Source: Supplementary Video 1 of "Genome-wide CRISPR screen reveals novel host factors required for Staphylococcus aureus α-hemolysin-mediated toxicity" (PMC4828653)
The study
The authors use a genome-wide CRISPR/Cas9 loss-of-function screen in the human myeloid cell line U937 to look for host genes that matter for the action of alpha-hemolysin (αHL), a pore-forming toxin, and then test individual knockout clones with fluorescently labelled toxin.

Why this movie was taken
It is the live-imaging view of labelled toxin with control cells, which carry a guide RNA against an unrelated gene (neutrophil elastase). Left panel: fluorescence of αHL tagged with Alexa Fluor 647 (shown red), which reports where the toxin is, both in the medium and on or in cells. Right panel: brightfield image of the same field. Toxin (2 µg/ml) was added 10 min after acquisition started, so the earliest frames are before toxin. Confocal microscope, 37 °C. The printed clock runs from 0 to 119 min over 120 frames, about 1 min per frame. Scale bar 15 µm.

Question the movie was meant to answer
Does the labelled toxin associate with the cells, when and where, and does the cells' appearance change over the recording?

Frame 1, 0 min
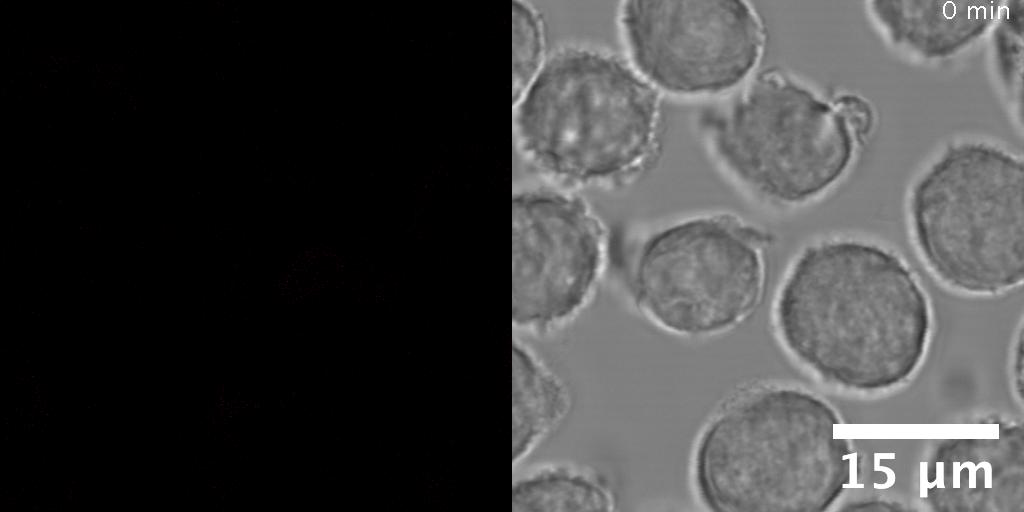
These are U937 cells, human monocyte-like cells that grow in suspension, here carrying a guide against neutrophil elastase, so their route for αHL should be intact. From other work, *S. aureus* secretes αHL as a soluble monomer that docks on the metalloprotease ADAM10 at the host surface. Seven monomers then assemble into a ring and drive a β-barrel through the plasma membrane. The pore lets K⁺ out and Na⁺ and, in many cells, Ca²⁺ in, which can lead to swelling, blebbing or death; cells may also endocytose the pores or shed them. The labelled toxin will show whether αHL concentrates on these cells above its level in the medium, though fluorescence alone cannot distinguish bound monomer from finished pore.

At 0 min no toxin has been added, and the toxin channel is essentially dark over cells and medium alike, so cell autofluorescence contributes almost nothing to later signal. Most cells are round, about 13 µm across, with sharp edges and finely granular interiors. Several carry short ruffles or microvillus-like projections, which suggests an active cortex. One cell already bears a rounded, bleb-like protrusion and a smaller neighbour has an irregular edge, so blebbing at this level exists without toxin and must be discounted later.

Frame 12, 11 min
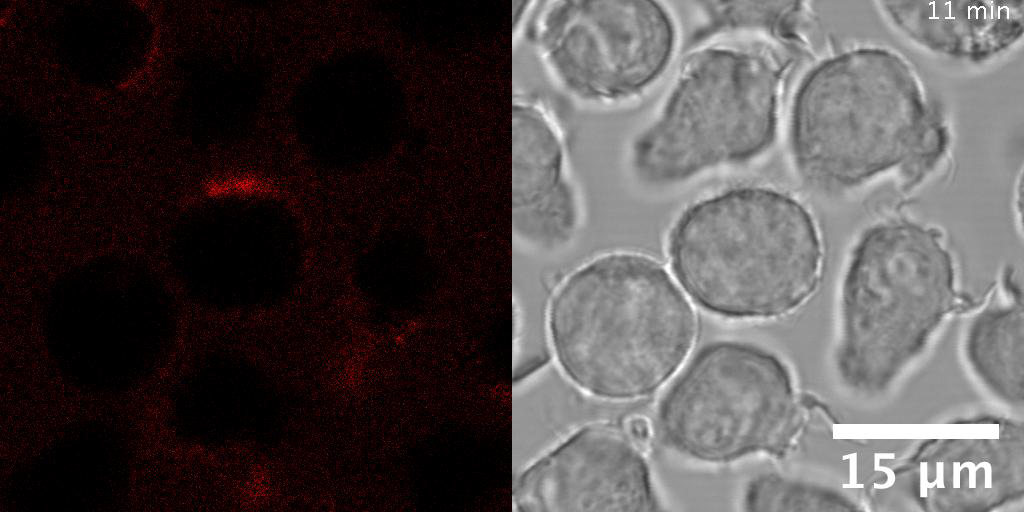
The toxin has now reached the cells: αHL appears in the medium at 10 min, where the channel was still dark at 9 min, and is brighter at 11 min, so it is still mixing in. Most cells stand out as dark silhouettes, so their interiors exclude it and show no detectable uptake. A bright arc hugs one side of a round central cell from 10 min, and fainter patches lie along another cell's margin and over the tapered end of an elongated one. These exceed the medium level, so αHL is probably already binding at the surface in places, perhaps where ADAM10 is accessible, though uneven mixing or toxin held among membrane folds could contribute.

One coarsely granular cell at the upper right edge excludes αHL at 10 min but is slightly less dark by 11 min. A cell with the same texture stood at the right edge before toxin, so its abnormal look probably predates it.

Before toxin, the cells were already changing shape and shifting position within minutes, extending and retracting ruffles; one had become elongated and bent by 9 min. This probably reflects actin-driven motility, so the pear-shaped cells now need no toxin effect. The early bleb-like protrusion was gone by 2 min. The rearrangement around toxin addition prevents confident tracking of individual cells.

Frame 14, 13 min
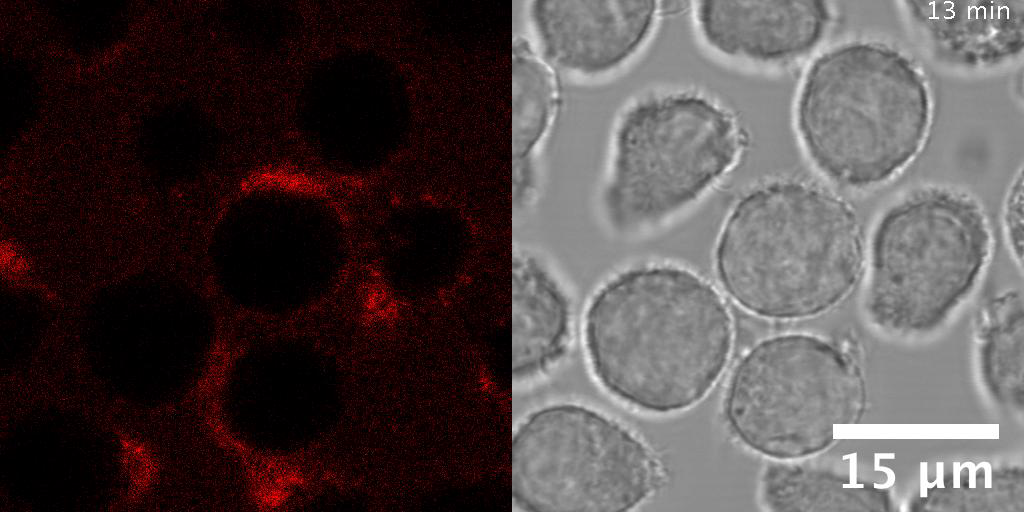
ΑHL is now accumulating on the cell surfaces, in patches rather than evenly. The central round cell keeps its bright arc at 11, 12 and 13 min, and the arc brightens and spreads along the margin. A dissolved protein this small would diffuse across such distances in seconds, so local uneven mixing is now unlikely and binding the better reading, although the medium level as a whole is still rising.

New αHL rims or patches mark one flank of the cell below and the narrow or rough ends of several others, including the pear-shaped right-hand neighbour, whose narrow end carried a sharp crescent at 12 min. These ends may be uropod-like rears where ADAM10 or toxin-bearing membrane collects. Folded membrane would also brighten the signal, though the lower cell's bright flank lies away from its ruffle. The upper right cell has little rim, so binding differs between cells.

Most interiors remain dark. The coarsely granular edge cell is the exception: its interior has risen to about a quarter of the medium level while its granules stay sharp, so it is probably beginning to leak. Several other cells have retracted large ruffles and rounded up. Given their earlier shape changes, this cannot yet be blamed on pores, and they show no clear swelling or blebbing.

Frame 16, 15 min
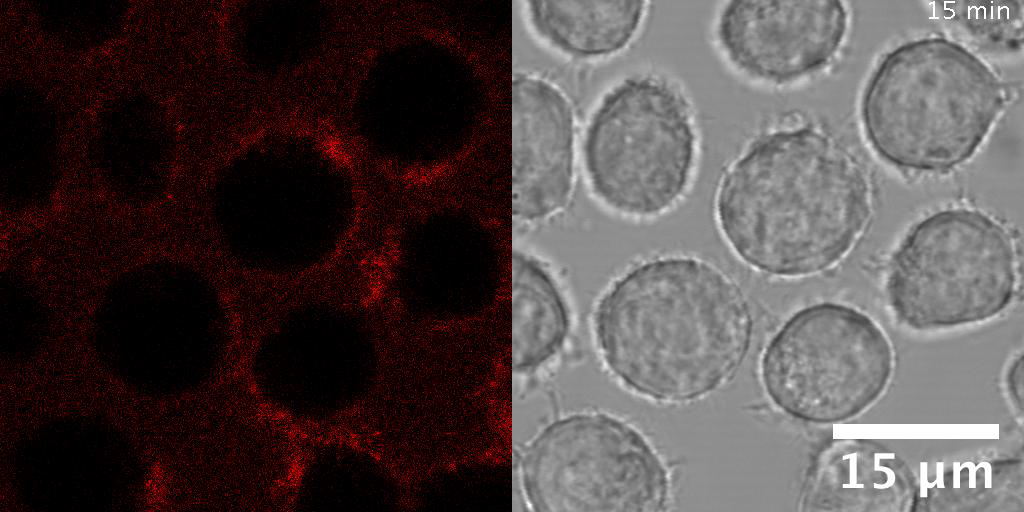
ΑHL remains concentrated at the cell surfaces, and its patches are redistributing. The central cell's broad arc is brightest by 15 min on the flank facing its upper right neighbour. That neighbour, which had little rim at 13 min, gained a crescent on its ragged facing end at 14 min and keeps a fainter one as it rounds up. The patch on the right-hand cell's rough flank also persists but loosens and dims. Across the field the excess of αHL at cell margins over the medium holds or rises slightly, so the local dimming need not mean net loss. Toxin therefore probably rides on mobile, folded membrane, whose retraction or flow would reshape the patches within a minute. Shedding, unbinding or folds leaving the focal plane could also contribute.

A pear-shaped cell on the left retracts its tapered end and becomes oval, while the central cell raises a small ruffle or bleb-like protrusion. Both fit the motility seen before toxin. Cell interiors stay dark except in the granular edge cell, which holds αHL at roughly a quarter of the medium level, so I see no clear uptake, and damage only in that cell.

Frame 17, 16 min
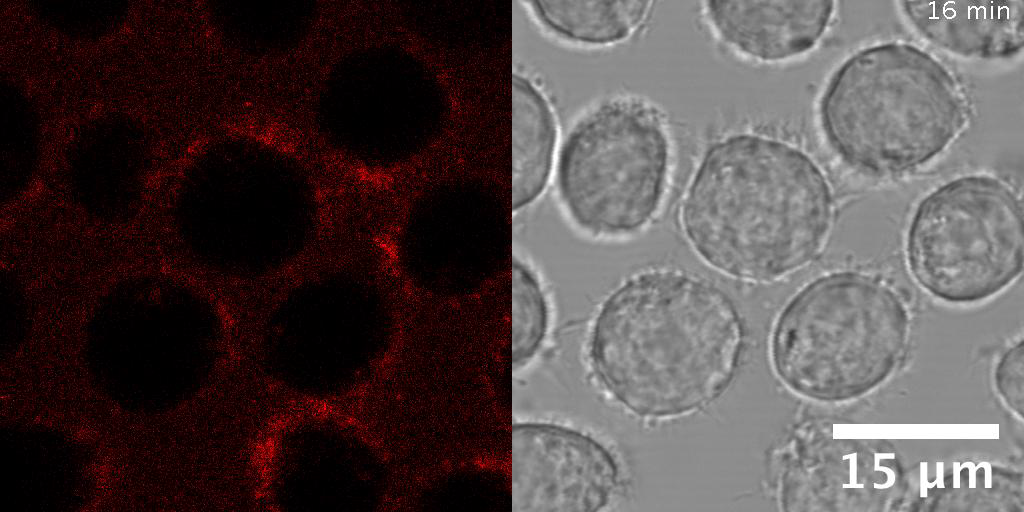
ΑHL stays patchy at the cell surfaces, but the patches behave differently from cell to cell. The central cell's patch moves within a minute from its upper right flank to its top, where its ruffle has given way to a fringe of fine projections. That fits toxin collecting on projecting membrane. However, these loosely held cells also shift by a few micrometres, so rolling could carry a patch around without surface flow.

The upper right cell keeps its patch on the same lower side. The right-hand cell rounds up and its loose patch tightens into a small bright spot, suggesting that bound toxin is gathered as membrane retracts. The rough-edged bottom cell gains a brighter crescent along its top and flank. Membrane folding alone is not enough, because the oval cell on the left has a ruffled top with little αHL; fewer accessible receptors are a possible reason. Interiors remain mostly dark, and no cell clearly swells or lyses apart from the granular edge cell, which still admits some toxin.

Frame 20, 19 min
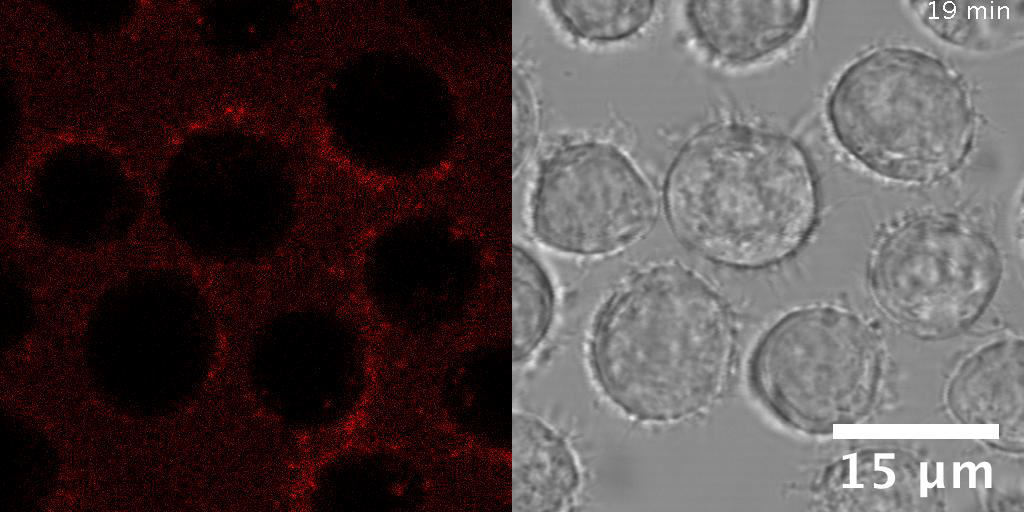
The first αHL spots appear inside the cell outlines, so some toxin may now be entering the cells. By 19 min a few small puncta lie just within the margins of the lower middle cell, the cell at the right edge and one at the top, and the bottom cell already had one at 17 min. Early endocytosis of bound toxin is a plausible reading. Surface folds dipping into the optical section would look similar, and most of each interior is still dark.

At the surface, αHL becomes less concentrated in single patches. The right-hand cell keeps its bright spot through 18 min, then at 19 min carries weaker spots around a bristling margin. The central cell's toxin stays with its fringe of projections as small dots, supporting an association with projecting membrane. The left oval cell, nearly bare at 16 min, gains a faint upper rim, which weakens my suggestion that it lacks receptors.

The granular edge cell fills diffusely rather than in spots, reaching nearly 40% of the medium level by 19 min, as expected for a slow leak. The other cells keep drifting and reshaping, without clear swelling or lysis.

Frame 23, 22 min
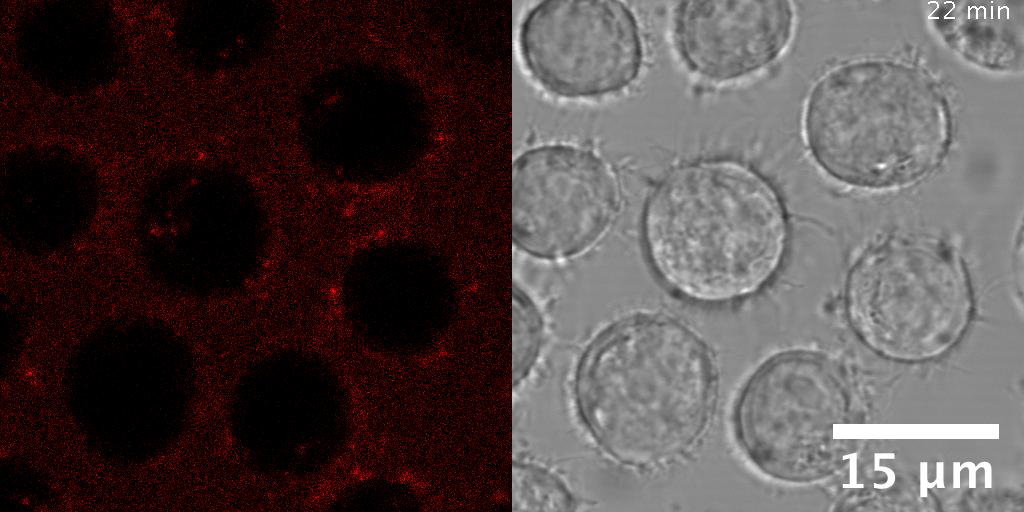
ΑHL now lies well inside the outline of the central cell, which makes uptake more likely than at 19 min. That cell's interior was dark then; from 20 to 22 min it holds a few puncta in its upper left half, still clustered there as the whole cell drifts. Toxin carried in endocytic vesicles would look like this. However, the cell's brightfield contrast changed as the spots appeared, so it may have tilted or shifted in height, bringing toxin on its upper or lower surface into the section. The upper right cell has a single interior spot by 22 min, while the large lower left cell stays dark.

Surface αHL is sparser, with broad crescents giving way to scattered dots; the excess of the brightest margins over the medium has fallen by about a third since 18 min. Internalisation, shedding or focus could each contribute. One bright dot coincides with a small knob on the right-hand cell's left flank, supporting toxin enrichment on protruding membrane.

Most cells drift together, probably passively, and remain intact without clear swelling, while the granular edge cell has filled to nearly half the medium level. The right-hand cell briefly tapers toward its lower neighbour at 21 min, then rounds up.

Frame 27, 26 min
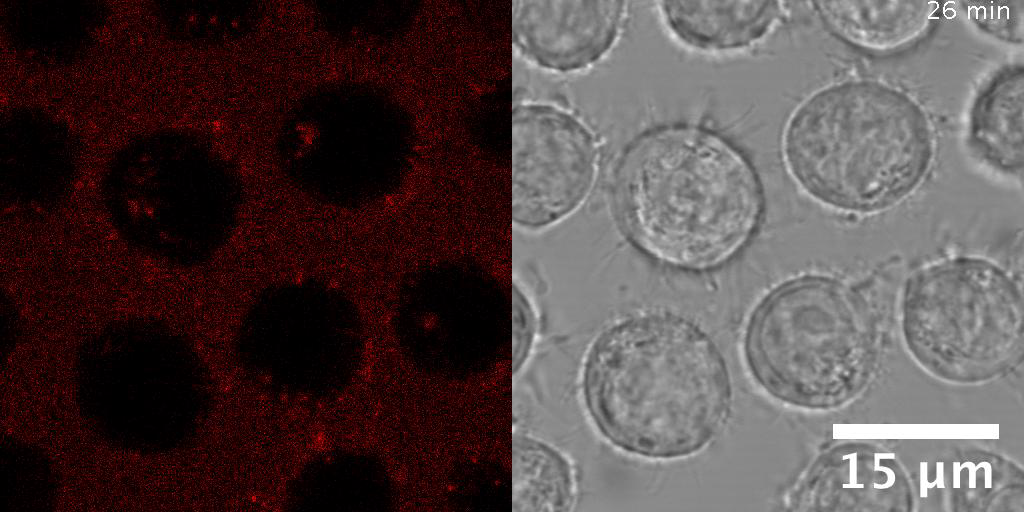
ΑHL is building up within the outlines of more cells, which makes uptake more likely. In the upper right cell, the lone interior spot at 22 min becomes a brighter, curved cluster by 25 to 26 min, while the central cell keeps its puncta in the same left half as it drifts. That persistence makes a brief tilt a weaker explanation. Endocytic vesicles gathering or fusing could give such clusters, though a deep surface fold would look similar in a single optical section.

The right-hand cell stays dark through 25 min, then shows one spot in a weak halo at 26 min. Its apparent width also fluctuates, so a change in height may have revealed the spot and I would not call this swelling. The lower middle cell's interior stays mostly dark, so cells differ in uptake or in how they sit in the section.

At 25 min αHL briefly marks a streak between these last two cells, probably on their projections. These cells remain round and bristling, without clear blebbing or lysis. The visible rim of the granular edge cell, by contrast, is diffusely filled to more than half the medium level by 24 min, without the spots seen in its neighbours.

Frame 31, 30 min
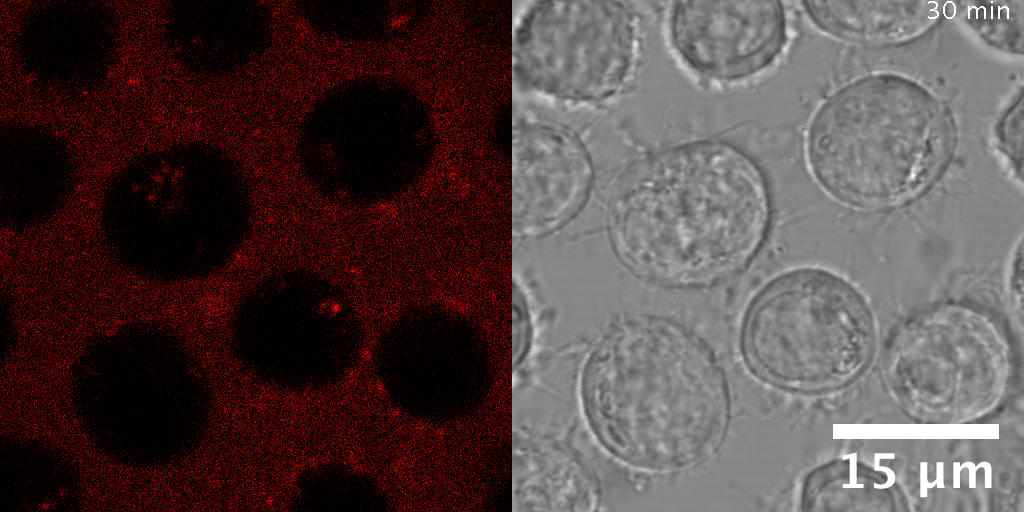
Toxin-bearing structures inside the cells are moving in and out of the thin optical section, as endocytic vesicles would if they moved or if the cells rolled. The lower middle cell has an αHL spot near its lower right side at 27 min, none at 28, then a diffuse spot at its upper right at 29 that sharpens into a bright pair by 30 min. Meanwhile the upper right cell's cluster fades from 28 min and the right-hand cell's spot is gone by then. This corrects my 26 min reading of steady build-up: single-plane brightness cannot measure how much toxin each cell holds.

The central cell is the exception. Its puncta persist and gather into a loose, ring-like group by 30 min, perhaps vesicles collecting around an internal compartment, though a surface fold remains possible. The large lower left cell stays dark apart from a few faint spots near its margin at 29 min.

The right-hand cell drifts alongside its lower middle neighbour, with a small αHL dot between them. These cells remain intact, without clear swelling or lysis. The medium signal is still climbing, about half as bright again as at 22 min, so toxin supply to the cells has not yet levelled off.

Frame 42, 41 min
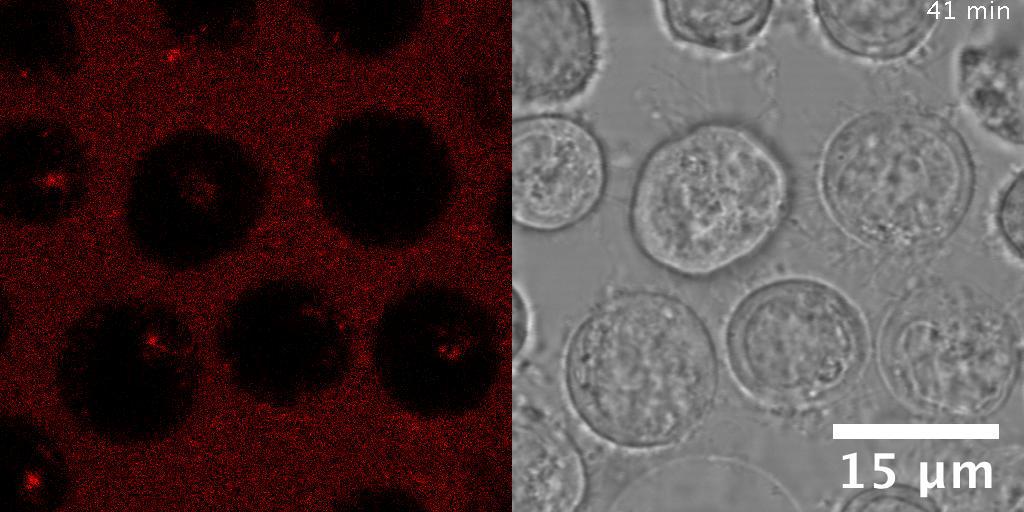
ΑHL is collecting in compact clusters deep inside several cells, which strengthens the case for endocytosis and transport inward. The right-hand cell holds only faint spots at 32 to 34 min, then keeps a cluster near its middle from 36 to 41 min. At 35 min it blurs and its dark silhouette vanishes for that one frame, so a cell rising out of the optical section can look as if it had filled with toxin. The large lower left cell, nearly dark until now, shows spots from 34 min and a bright cluster by 39 min. Vesicles converging beside the nucleus would look like this, though no marker identifies the compartment. The central cell's group dims to a diffuse ring, perhaps leaving focus, while the upper right cell stays mostly dark.

More of the granular edge cell is in view from 33 min, and αHL inside it climbs from about two thirds to four fifths of the medium level. That continues the slow filling seen since 11 min, so permeabilisation is its best reading. A large, smooth, pale outline also appears at the bottom by 38 min and does not exclude αHL. It could be a swollen, permeable cell ghost or large bleb, though a structure outside the focal plane would look similar. Other cells still exclude toxin outside their clusters.

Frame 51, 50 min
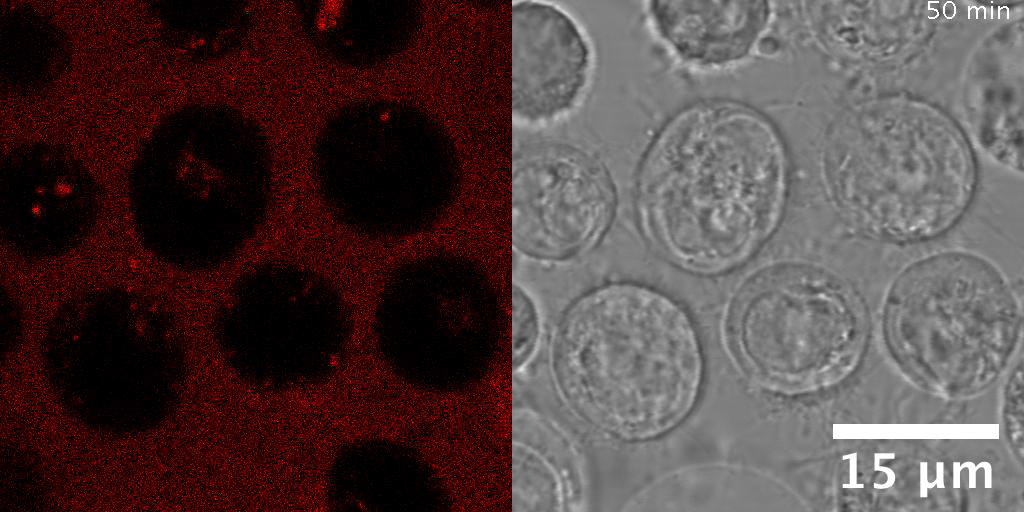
The cells keep αHL in internal compartments whose arrangement changes, while most of the surrounding cytoplasm still excludes it. The right-hand cell's compact cluster opens into a loose ring by 46 to 47 min and is faint by 50 min; vesicles dispersing around a compartment, or a cluster leaving focus, would both fit. The central cell's group persists as its outline becomes oval. The left-edge cell loses its cluster by 44 min and shows bright spots again from 48 min. The large lower left cell's cluster likewise dims from 42 min to small peripheral puncta, then a bright cluster reappears at 49 min, so disappearance need not mean degradation or recycling. The top right cell gains a cluster from about 46 min.

The pale outline at the bottom remains toxin-filled. The granular edge cell now shows a broader, smoother outline and holds αHL at about nine tenths of the medium level. Having excluded toxin at 10 min, it has taken roughly 40 min to equilibrate, which fits a slow loss of the membrane barrier better than a simple change in height, and its outline suggests swelling. I see no widespread lysis.

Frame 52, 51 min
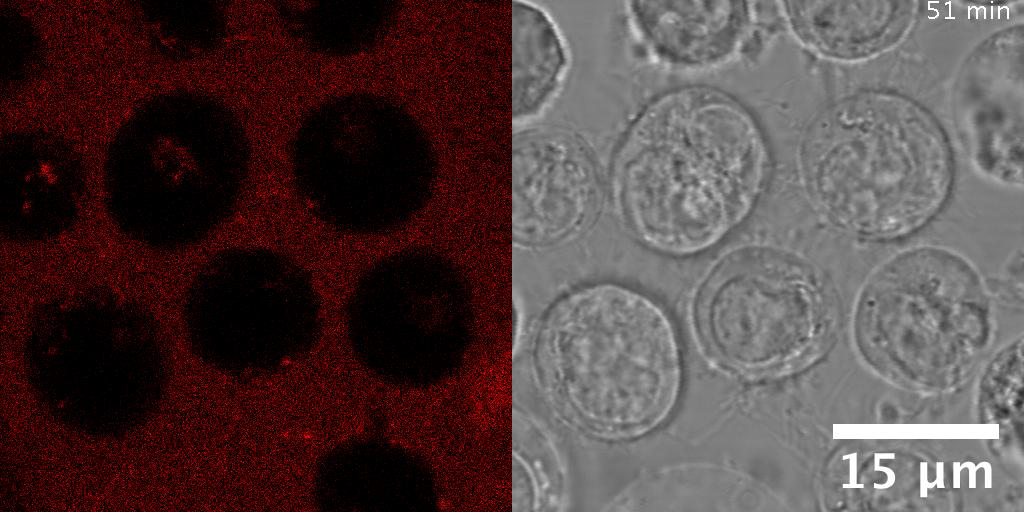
Most cells are still intact and excluding αHL, but a second damaged-looking cell is now coming into view. As the group drifts together by about 2 µm, probably passively, more of a dark, coarsely granular cell appears at the lower right edge. αHL in its visible part is nearly twice the medium level, so toxin has not merely leaked in but is held there, as expected if a permeable cell exposes internal membranes or proteins that bind it. Toxin on a surface lying in the optical section could look similar. The granular upper right edge cell, which filled gradually from 11 min, now excludes almost no toxin but does not concentrate it. The two cells may therefore differ in how much binding material remains inside.

The top right cell loses its bright cluster within a minute while its brightfield outline sharpens; a change in height or orientation is likelier than clearance of the toxin. The central cell keeps its αHL group as a loose ring while drifting, consistent with a retained internal compartment.

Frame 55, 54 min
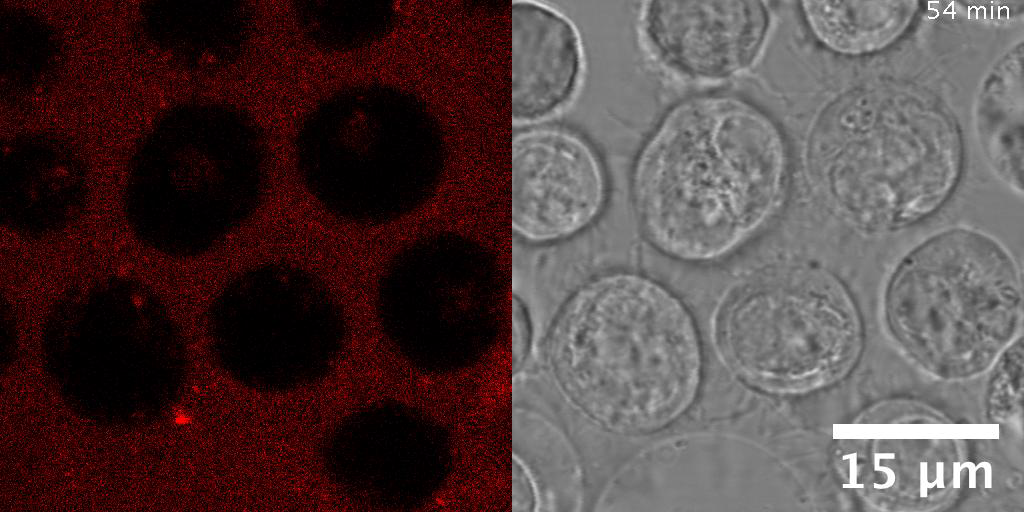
The cells mostly retain αHL in internal compartments while their cytoplasm still excludes it, and over these three minutes one compartment gains a possible structural counterpart. In the upper right cell, a faint toxin patch becomes a clearer small ring by 54 min, close to a group of round, vacuole-like bodies in brightfield. Toxin in or around enlarged endosomes is plausible, though overlap in a thick brightfield image is weak evidence. The central cell's loose ring dims within a minute and stays dim; the left-edge cell keeps its bright spots through 53 min, then fades. Both probably reflect shifts in height more than toxin loss.

Bright αHL clumps appear outside cells, one beside the left-edge cell only at 52 min, another by the lower left cell at 54 min. These could be shed toxin-bearing membrane, but drifting aggregates or debris would look the same.

The granular lower right edge cell still holds αHL well above the medium level, and the upper right edge cell still admits it, so both remain permeabilised. The other cells stay intact.

